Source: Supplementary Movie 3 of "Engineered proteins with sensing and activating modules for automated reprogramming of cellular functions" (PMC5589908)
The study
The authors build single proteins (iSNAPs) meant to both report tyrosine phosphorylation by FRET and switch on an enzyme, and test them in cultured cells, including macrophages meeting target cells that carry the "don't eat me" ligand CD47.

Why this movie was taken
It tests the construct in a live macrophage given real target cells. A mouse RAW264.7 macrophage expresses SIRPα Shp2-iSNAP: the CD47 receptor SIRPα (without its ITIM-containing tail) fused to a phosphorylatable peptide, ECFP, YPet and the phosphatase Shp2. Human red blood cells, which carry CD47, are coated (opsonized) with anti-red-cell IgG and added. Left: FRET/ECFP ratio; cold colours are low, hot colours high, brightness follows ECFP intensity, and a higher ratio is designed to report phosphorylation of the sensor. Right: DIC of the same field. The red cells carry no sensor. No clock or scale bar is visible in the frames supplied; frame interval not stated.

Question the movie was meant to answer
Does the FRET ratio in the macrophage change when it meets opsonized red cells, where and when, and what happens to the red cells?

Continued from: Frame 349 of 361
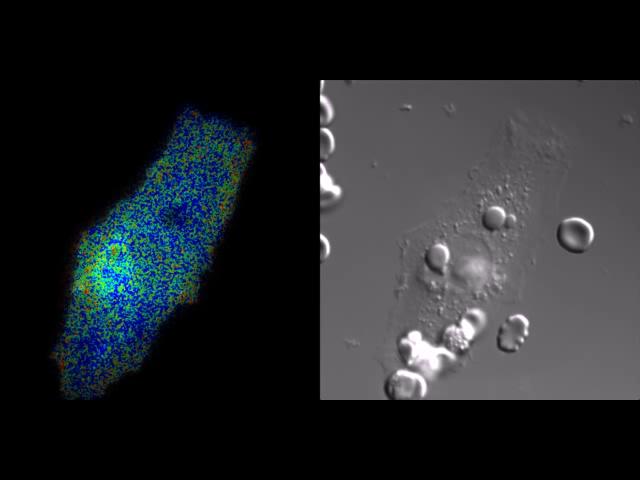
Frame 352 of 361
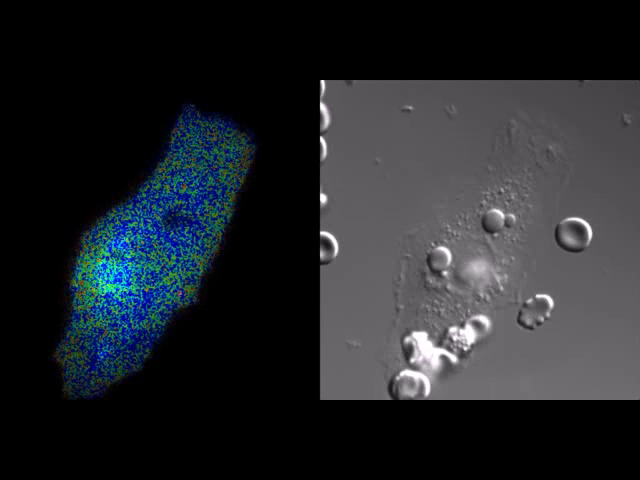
The macrophage's damaged prey takes on a form much like the compact one: its surviving lobe is now a near-perfect sphere, and the short tail beside the low-contrast patch has become a small bright bead. The tail may be the remnant of the neck to the lost lobe, rounding up or pinching into a vesicle as the membrane loses its spectrin support, though refocusing could sharpen it. The lobe keeps its contrast and size, so its haemoglobin is probably retained and breakdown has not visibly spread.

Around this prey, the raised FRET ratio weakens on the outer side while ECFP stays bright, as if phosphatases were gaining without dispersing the sensor. However, high-ratio specks also thin along margins without prey, so a cell-wide or measurement change is as likely as local dephosphorylation.

The compact prey keeps its bud and ECFP hole, and the narrow-end red cells stay attached without a sensor response. The crenated neighbour turns and drifts freely again. These changes arrive in one step, leaving rates unknown.

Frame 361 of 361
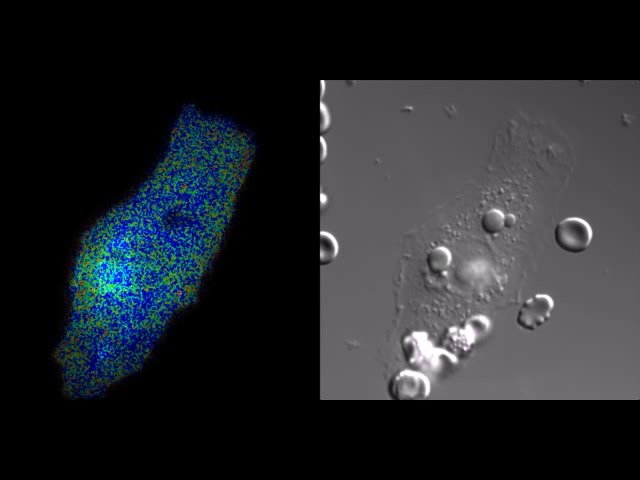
The macrophage ends the movie on the image recorded at frame 352, still holding its prey. The damaged prey's spherical lobe and bead, the compact prey's bud and ECFP hole, and the attached narrow-end red cells are the same picture held to the end. The weakening of the FRET ratio seen at frame 352 can therefore be neither confirmed nor dismissed.

Across the movie, the ratio rose locally after the macrophage gripped red cells. It faded early at one contact, persisted unevenly at another and was brief at the narrow end, which fits local competition between kinases and phosphatases. Two prey were retained and probably taken up, and one perhaps partly lysed. Membrane sealing was never shown, and without a control cell the movie cannot say whether the sensor's Shp2 promoted engulfment.

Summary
A macrophage weighs IgG on prey, which drives engulfment through Fcγ receptors, kinases and actin, against CD47, which restrains it through SIRPα. Here the engineered SIRPα sensor should raise FRET when phosphorylated and release Shp2 activity. Only frame numbers give timing, and the file holds just 37 recorded images, nearly all held for ten frames.

At frames 1–49 the macrophage had no prey and kept a mostly low, flickering ratio. By frame 97 red cells touched both side margins and the narrow end. By frame 142 the ratio had risen at both side contacts, and the gripped cells had crumpled. By frame 189 one contact had faded while the other stayed raised. The first narrow-end contact rose only briefly (around frames 175 and 192). A second one there rose from frame 212, peaked at frames 222–241 and was lost at frame 242.

The prey at the faded contact became a sphere with a bud (frame 208), while ECFP around it fell until a hole appeared by frame 222. The other prey's lobes rounded, one dimmed, and at frame 292 it lost its contrast in a single image step. Both prey lay among the macrophage's granules at the end, while narrow-end red cells remained attached without clear engulfment.

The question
The movie answers this partly. The ratio did rise, locally and after contact: frames 1 and 49 give the baseline, frame 97 shows contact with little response, and frame 142 shows the rise. It faded at one prey by frame 189, persisted unevenly at the other through frame 342, weakened at frame 352, and was transient at the narrow end.

Two red cells were retained, moved inward and changed shape, so uptake is likely, but membrane sealing was not shown. One was perhaps partly lysed. Held images hide rates. This movie has no control cell, so it cannot prove that phosphorylation caused the rise or that Shp2 aided engulfment. In the same study's movie of bone-marrow macrophages with lymphoma cells, a sensor lacking the phosphatase domain kept a raised ratio at its contacts without engulfment. The cell with the full sensor took in a target, and its ratio rose and then faded. The rise there did not need the sensor's own phosphatase, and uptake and fading went with it, but each was one cell.

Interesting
1. Sensor accumulation and ratio separate: ECFP-bright contacts can read low (frames 189 and 222). Local phosphatases may reverse phosphorylation without dispersing SIRPα. Confidence is moderate, since membrane overlap and haemoglobin affect the signal. A non-phosphorylatable sensor, phosphatase inhibition and a membrane marker would test this.

2. One lobe of a prey loses its contrast at frame 292, while its partner neither grows nor changes in that image and the outer ratio strengthens. The lobes may have become separate compartments, one lysing into a ghost. Confidence is moderate for the loss of haemoglobin and low for where it happened. Haemoglobin absorption imaging, a red-cell membrane dye and a phagosome acidity probe would distinguish these.

3. Both prey end as spheres, each beside a small bud or bead. In mouse macrophages, closing cups often squeezed and pinched off the tip of IgG-coated human red cells (PMC7948798), so the buds could come from cup closure. However, one red cell carried a stalk before it touched this macrophage (frames 122–151), so shape alone does not show squeezing. I am fairly sure of the shapes but not of the cause. Volumetric imaging of labelled red-cell membrane and spectrin, with and without actin inhibition after contact, would test it.

